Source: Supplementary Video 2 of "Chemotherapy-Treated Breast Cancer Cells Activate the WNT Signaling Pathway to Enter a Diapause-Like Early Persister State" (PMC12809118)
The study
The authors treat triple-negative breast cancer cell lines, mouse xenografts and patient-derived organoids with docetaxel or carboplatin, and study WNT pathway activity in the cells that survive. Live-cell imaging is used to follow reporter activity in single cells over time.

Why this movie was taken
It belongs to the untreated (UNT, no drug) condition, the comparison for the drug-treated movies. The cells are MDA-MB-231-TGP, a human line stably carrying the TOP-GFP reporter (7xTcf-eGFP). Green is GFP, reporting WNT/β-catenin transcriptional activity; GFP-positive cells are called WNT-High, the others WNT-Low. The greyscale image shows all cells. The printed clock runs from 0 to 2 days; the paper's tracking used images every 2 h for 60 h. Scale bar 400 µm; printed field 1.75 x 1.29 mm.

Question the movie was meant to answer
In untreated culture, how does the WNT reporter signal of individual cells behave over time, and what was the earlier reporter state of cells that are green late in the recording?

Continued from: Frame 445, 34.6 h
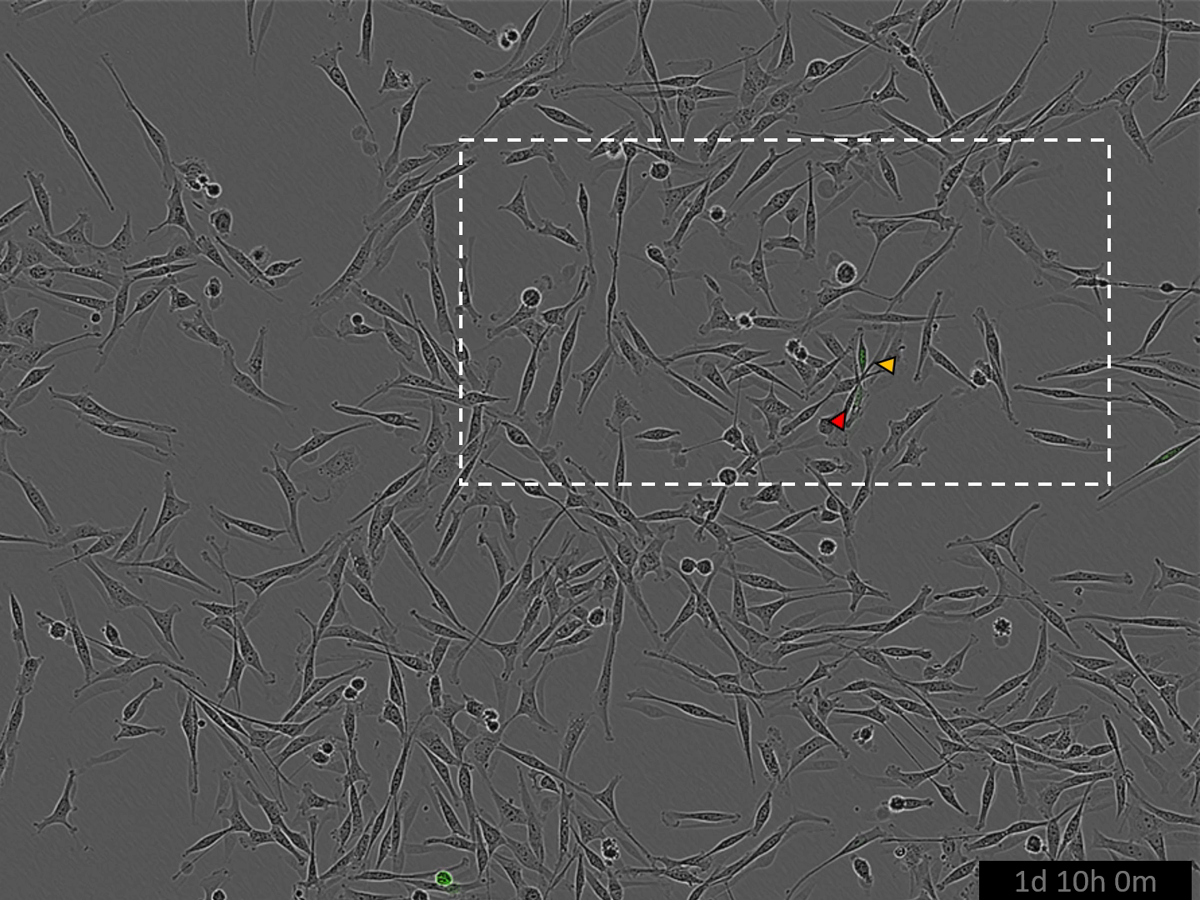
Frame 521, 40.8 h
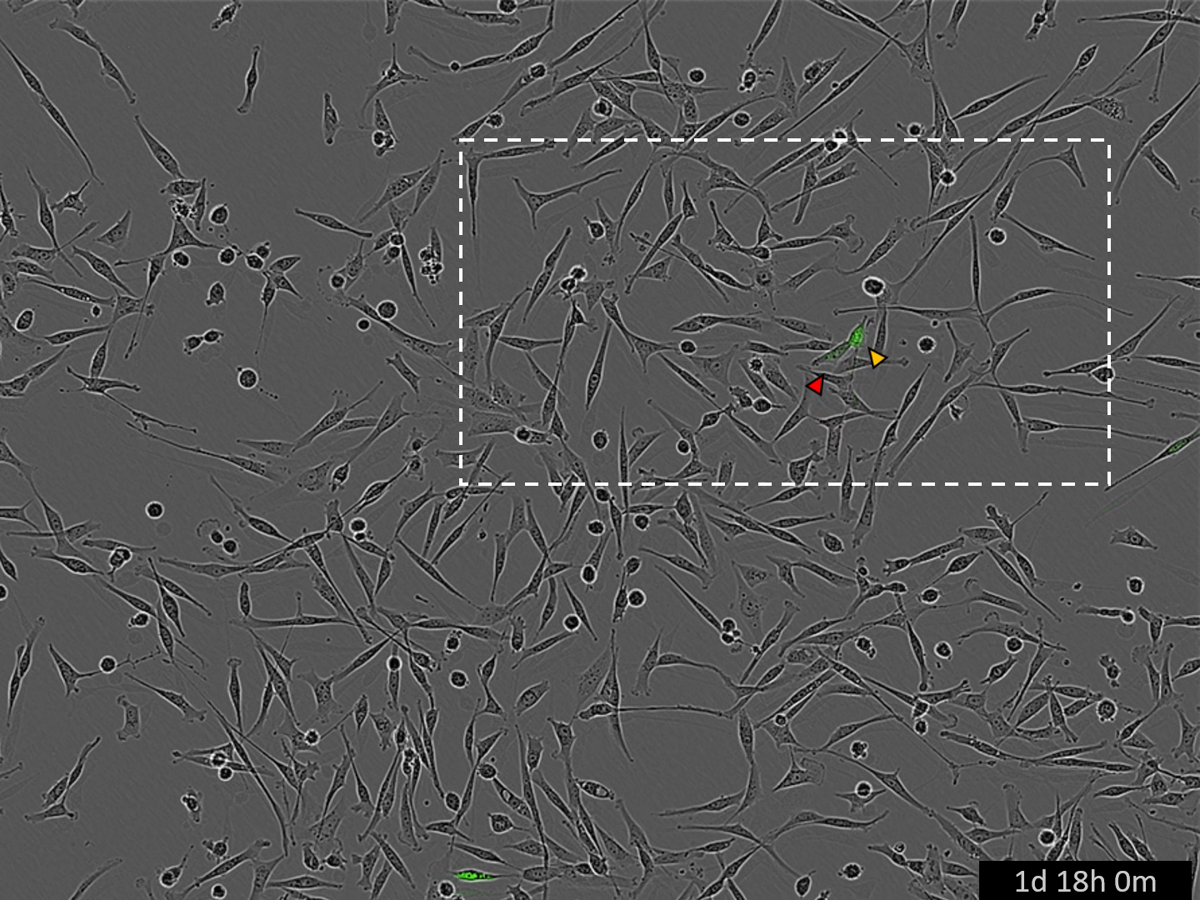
The two marked cells are sustaining WNT reporter output and becoming more clearly WNT-High, even as they migrate. They lie side by side at 36 h, separate by more than a cell length at 38 h, then rejoin by 42 h, both GFP-positive throughout while most cells they pass stay WNT-Low. The signal therefore travels with the cells, favouring a cell-intrinsic or inherited state over a fixed local WNT source. GFP strengthens from 34 h to 40 h while both are spread, consistent with continued β-catenin/TCF transcription and reporter accumulation. The brightest cell is nearer the red mark at 38–40 h but nearer the yellow one at 42 h; its compact shape there may contribute, or the cells may have crossed.

The round positive cell at the lower edge re-spreads into a bright spindle by 38 h and stays positive, making dying-cell autofluorescence unlikely. Rounded cells become more numerous by 42 h, probably reflecting continued division, though some may be detaching or dying; nearly all lack visible GFP.

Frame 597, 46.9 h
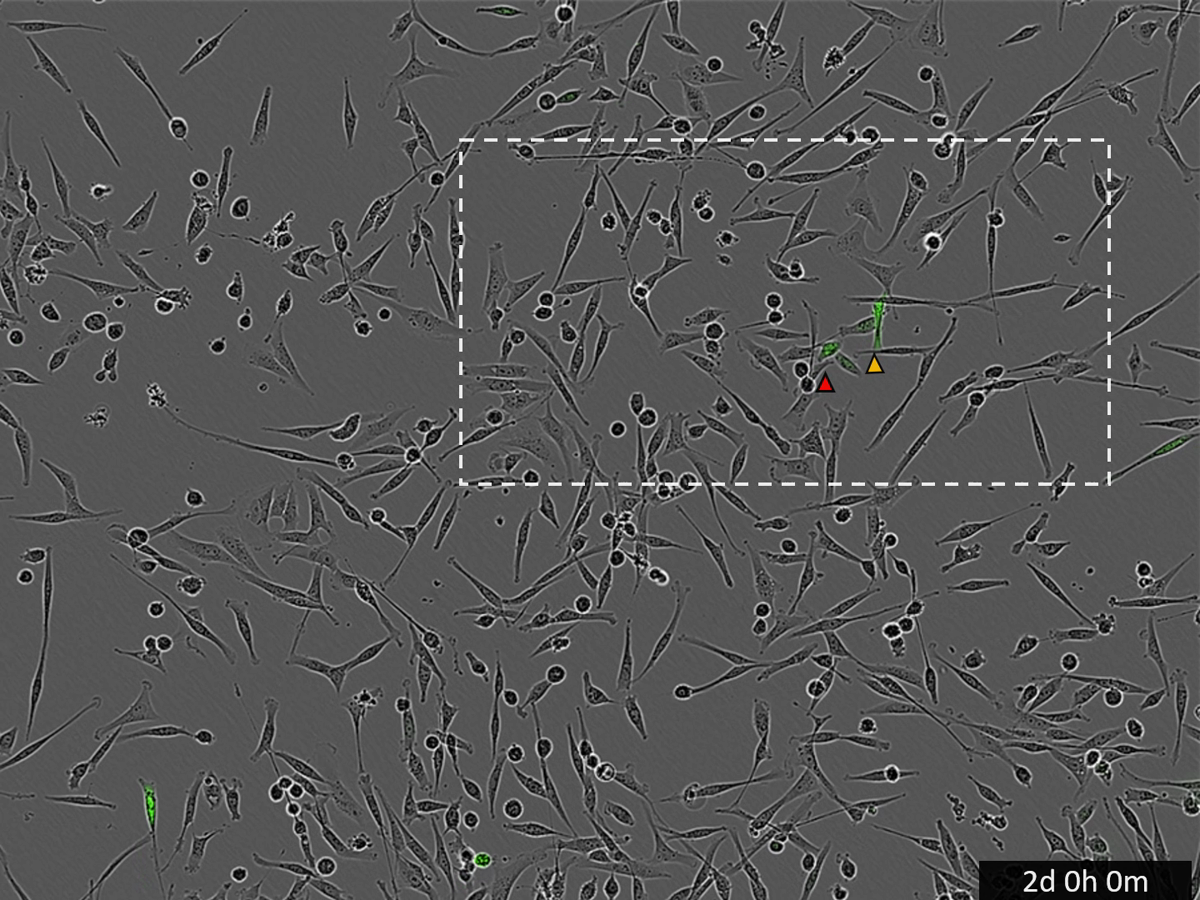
WNT reporter output persists in the two marked cells through 48 h, and the local WNT-High group appears to grow. The cell by the yellow mark stays brightest as it re-spreads from 44 h into a long, narrow spindle, so its earlier compact shape alone does not explain its strong GFP. The cell by the red mark is dimmer, suggesting different β-catenin/TCF output, onset time or GFP dilution. From 44 to 46 h two more small cells beside them show weaker GFP, one of them ruffled when it first appears, and both are clear by 48 h. They could be daughters sharing inherited reporter or neighbours newly switching on; no clear division is caught, so my preference for a cell-intrinsic state over a local WNT signal should be softened.

Elsewhere, a small spindle above the outline becomes positive by 44 h and stays so, a possible further activation, though crowding hides its history. The positive spindle crossing the lower edge from 44 h is not new to the culture: the companion recording of this field follows it as WNT-High since time zero. The other cell at that edge, also positive from the start, has rounded up again. Rounded cells keep increasing, from roughly 70 at 42 h to more than 90 at 48 h in this view, and some ragged clumps are probably dying, yet nearly all cells remain WNT-Low. Without drug, late WNT-High cells thus include both persisting positive cells and cells that became positive from an apparently WNT-Low state.

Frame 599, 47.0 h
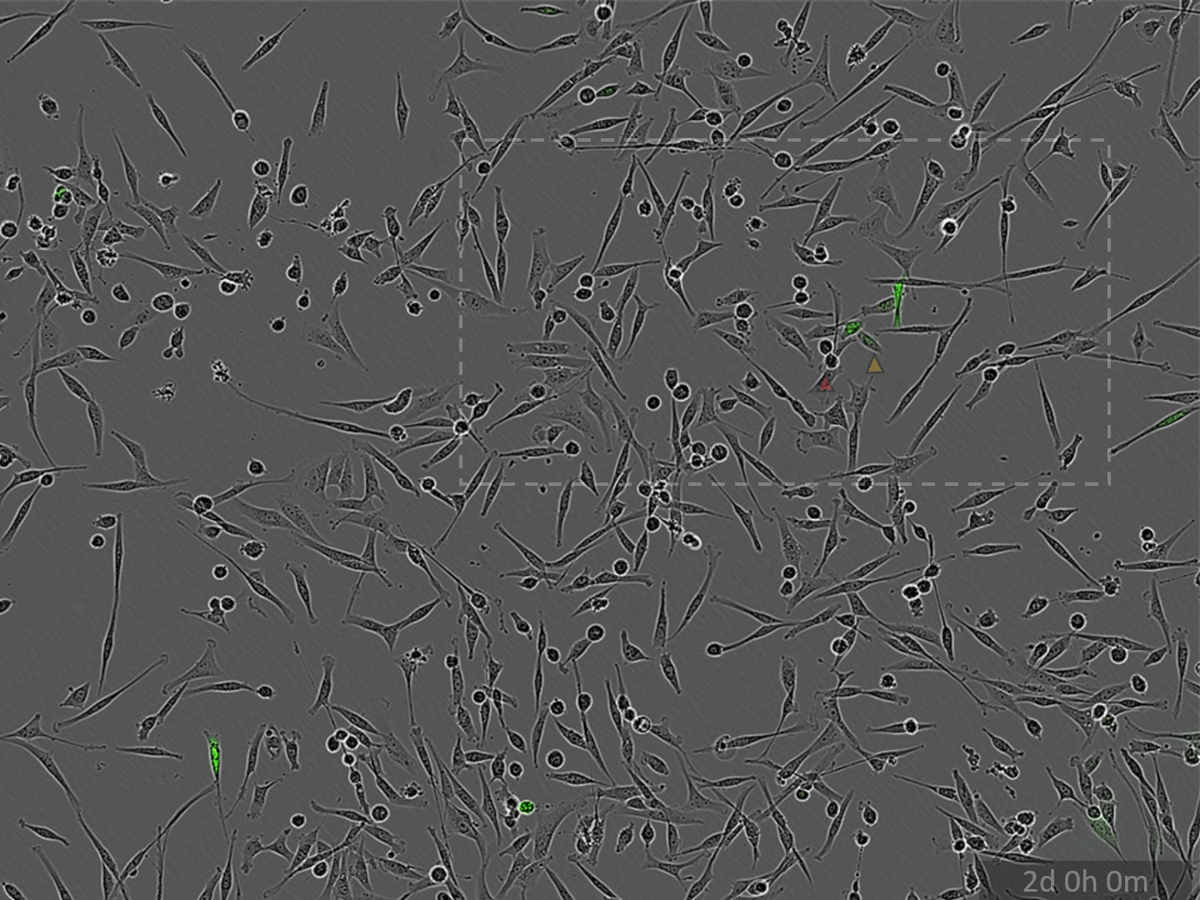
The cells have not advanced in biological time: the clock stays at 2 days, and the four-cell WNT-High group near the marks keeps its shapes, contacts and relative GFP levels while the view widens. The marks are sliding off their cells, so they no longer identify them.

The wider view does place that group in its population. GFP-positive cells now visible elsewhere include a small one in a crowded patch at the far side and a broad, faint one in the opposite lower corner. These are existing cells entering view, not new activations. About ten cells are now positive, against about five at the start, but total cell number has also grown, so the WNT-High fraction may have changed little. Division of positive cells, rare switching and migration could each contribute. The scattered positives, mostly among WNT-Low neighbours, argue against a culture-wide rise in β-catenin/TCF output, although local signals remain possible.

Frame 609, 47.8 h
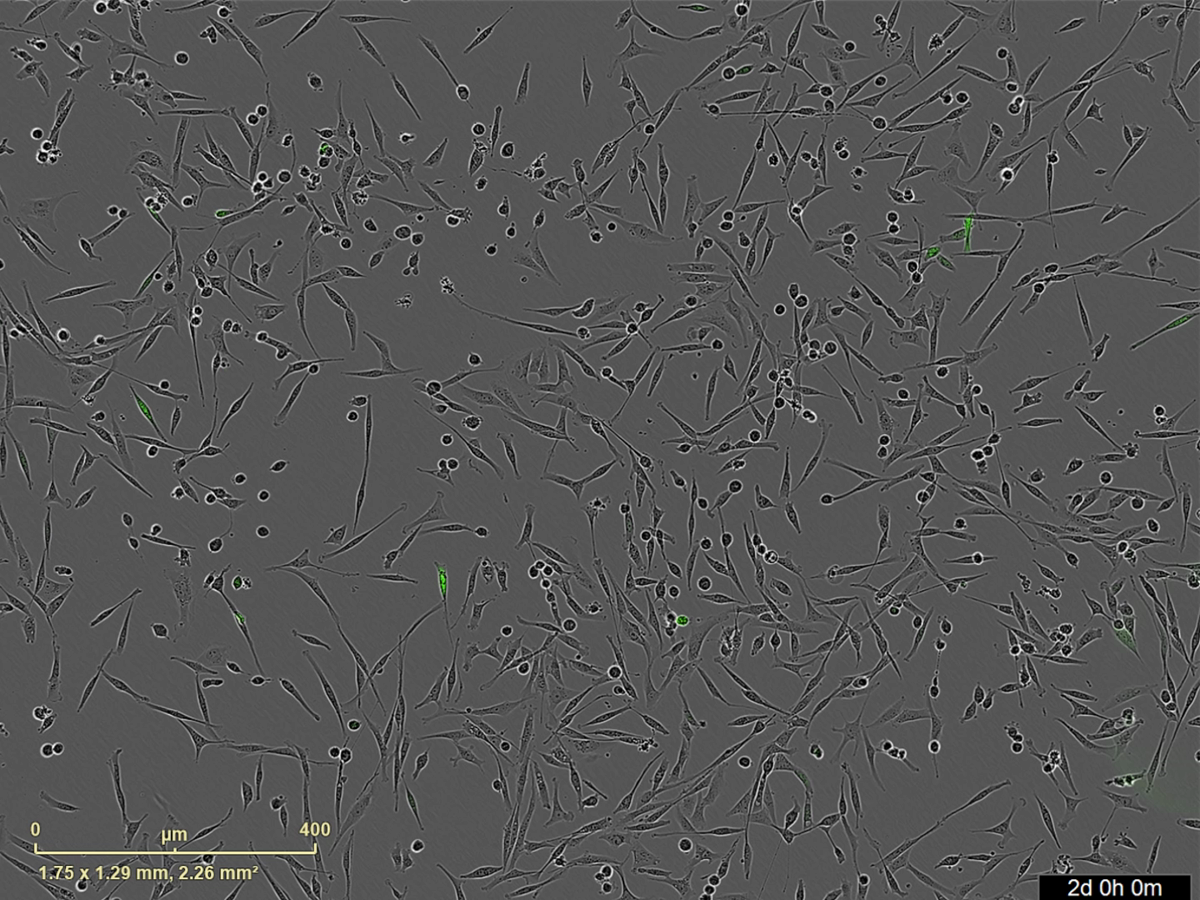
The cells remain at the 2-day moment: the clock is fixed, and neighbours keep the same shapes and GFP levels as the view widens to the full culture. GFP-positive cells appearing at the margins, including several spindles on the far side, were already there.

My earlier count of about ten WNT-High cells came from a cropped view. The whole culture holds about thirteen clearly positive sites and more than twenty when faint cells are included, against about five cells at the start; a diffuse glow near one corner makes a cell there uncertain. Total cell number has also risen substantially, so the WNT-High fraction is still only a few percent, and whether it increased cannot be judged by eye.

Growth of positive lineages could supply some of these cells, but the two initially WNT-High cells marked in the companion recording of this field each remain a single positive cell for the whole 48 h, so it need not explain most of them. Bright spread cells probably maintain β-catenin/TCF transcription, since stable GFP alone would be expected to fade over two days. The marked cells here add evidence that some cells without visible GFP switch on without drug. Most late positives have no followed history, so the frequency of switching remains unknown.

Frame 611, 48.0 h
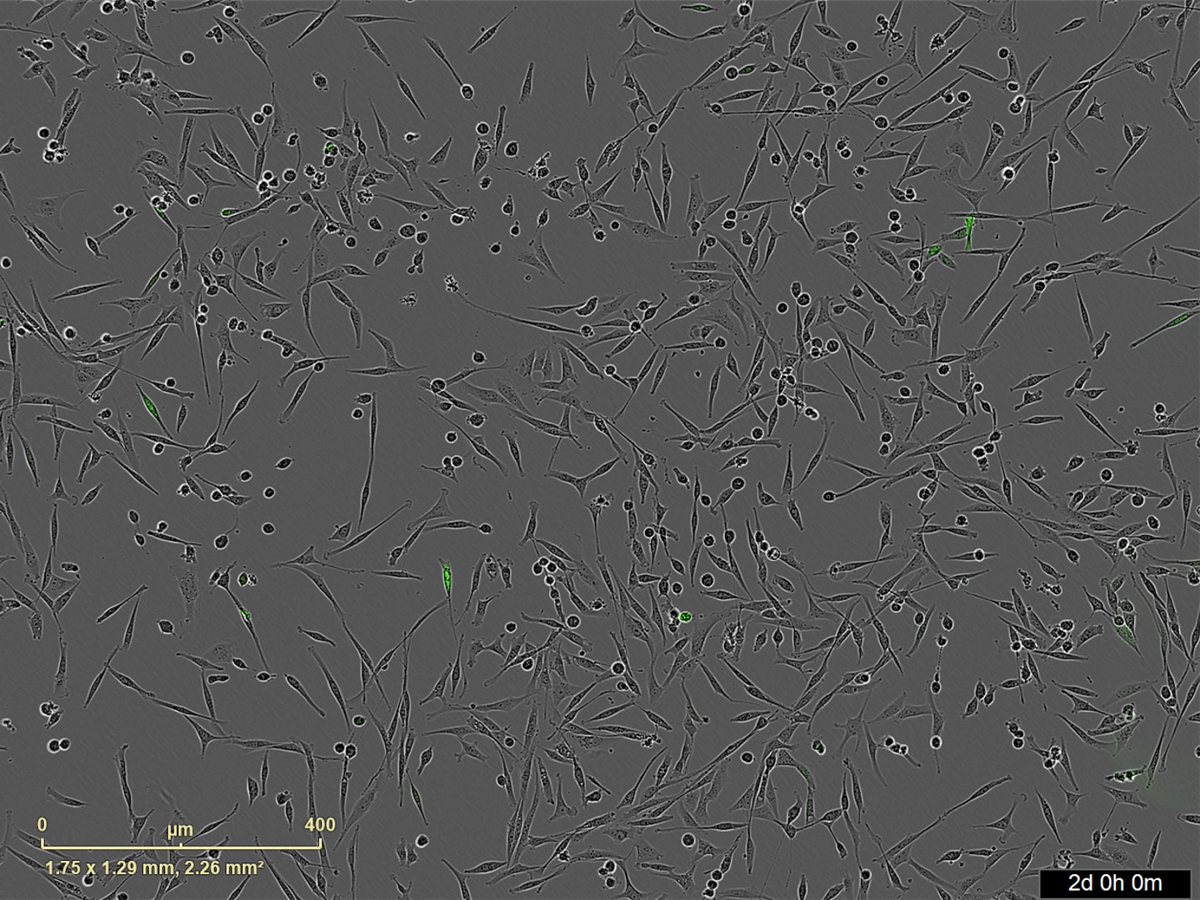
The cells are still at the 2-day moment: the clock is fixed, and all keep the same shapes, contacts and relative GFP levels as the last margin of the culture comes into view. This adds no evidence about reporter stability.

The end state does show that WNT output is graded. Near the bright spindle and the smaller positive pair, several slender cells and one round cell carry barely visible GFP, so the count, from about thirteen clear positives to more than twenty with the faintest included, depends on where WNT-High is cut off. Dim cells could be starting to accumulate GFP, holding weak β-catenin/TCF activity, or diluting inherited reporter. One compact positive cell touches a ragged, unlabelled body, possibly a dying neighbour, so its GFP may be concentrated by rounding.

Overall, untreated cells remain mostly WNT-Low. The marked cells suggest that some late WNT-High cells arise from WNT-Low ones, but crowded tracks and two-hour gaps leave that lineage, and the frequency of switching, unproven.

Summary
MDA-MB-231-TGP cells report β-catenin/TCF transcription through eGFP. In the known pathway, a destruction complex keeps free β-catenin low until WNT signalling restrains it. GFP lags behind pathway activity and can outlast it. By the printed clock, the culture began sparse and mostly WNT-Low, with about five clearly GFP-positive cells among a few hundred. The cells migrated as loosely attached spindles, and many rounded and re-spread, probably dividing. The authors' two marked cells had no visible GFP through 18 h. At 22 h the spread spindle at one mark carried weak GFP; it was brighter in a compact body there at 24 h, and faint again in slender cells between the marks at 26–28 h. From 30 h two cells there were positive, and their signal rose strongly to 42 h and persisted to 48 h, when two weaker positive cells lay beside them. By then about thirteen positive sites were clear, and more than twenty counting faint ones, in a much denser culture, so WNT-High cells remained a small minority.

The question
The movie answers this in part: cells that are WNT-High late have at least two origins without drug. First, the marked cells appear WNT-Low from 0 to 18 h, become weakly positive by 22 h, and are clearly and increasingly positive from 30 h. This is probably new activation, though crowding, a cut between 18 and 22 h and two-hour intervals leave the lineage dependent on the authors' marks. A spindle beyond the outline's corner also went from undetectable to clear GFP between 24 and 26 h, if it is one cell. Second, the positive cells that come and go at the lower edge are followed in the companion recording of this same untreated field, and they were WNT-High from time zero to 48 h. Most other late positives have no followed history. I saw no convincing WNT-High to WNT-Low switch; the brief signal at 16 h fits low GFP made visible by rounding. The marked cells were probably chosen with hindsight, so switching frequency cannot be estimated.

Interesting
First, the two marked cells became positive close together in space and time while most neighbours stayed WNT-Low. They may be relatives inheriting a primed state, or may share a short-range WNT signal. The pattern is fairly clear, its cause uncertain. Lineage barcoding, faster imaging with a nuclear marker, and blocking WNT secretion with a porcupine inhibitor could separate these.

Second, GFP levels were graded, and low levels became visible or vanished as cells rounded and re-spread, at 16 h, 24 h and probably 26 h. Some cells scored WNT-Low may therefore carry weak reporter, which would make part of the apparent switching a crossing of a detection threshold. The range is clear; how many WNT-Low cells are truly silent is not. A destabilised GFP reporter with a constitutive control fluorophore would help.

Third, rounded cells rose roughly tenfold, from about ten or fewer in most images to 26 h to about 90 at 48 h in the enlarged view, and almost all lacked GFP. They could be mitotic, detaching or dying, perhaps as crowding or medium depletion grew. The increase is clear, the explanation weak. Histone-labelled chromosomes, a caspase-3/7 dye and medium replacement would test it.

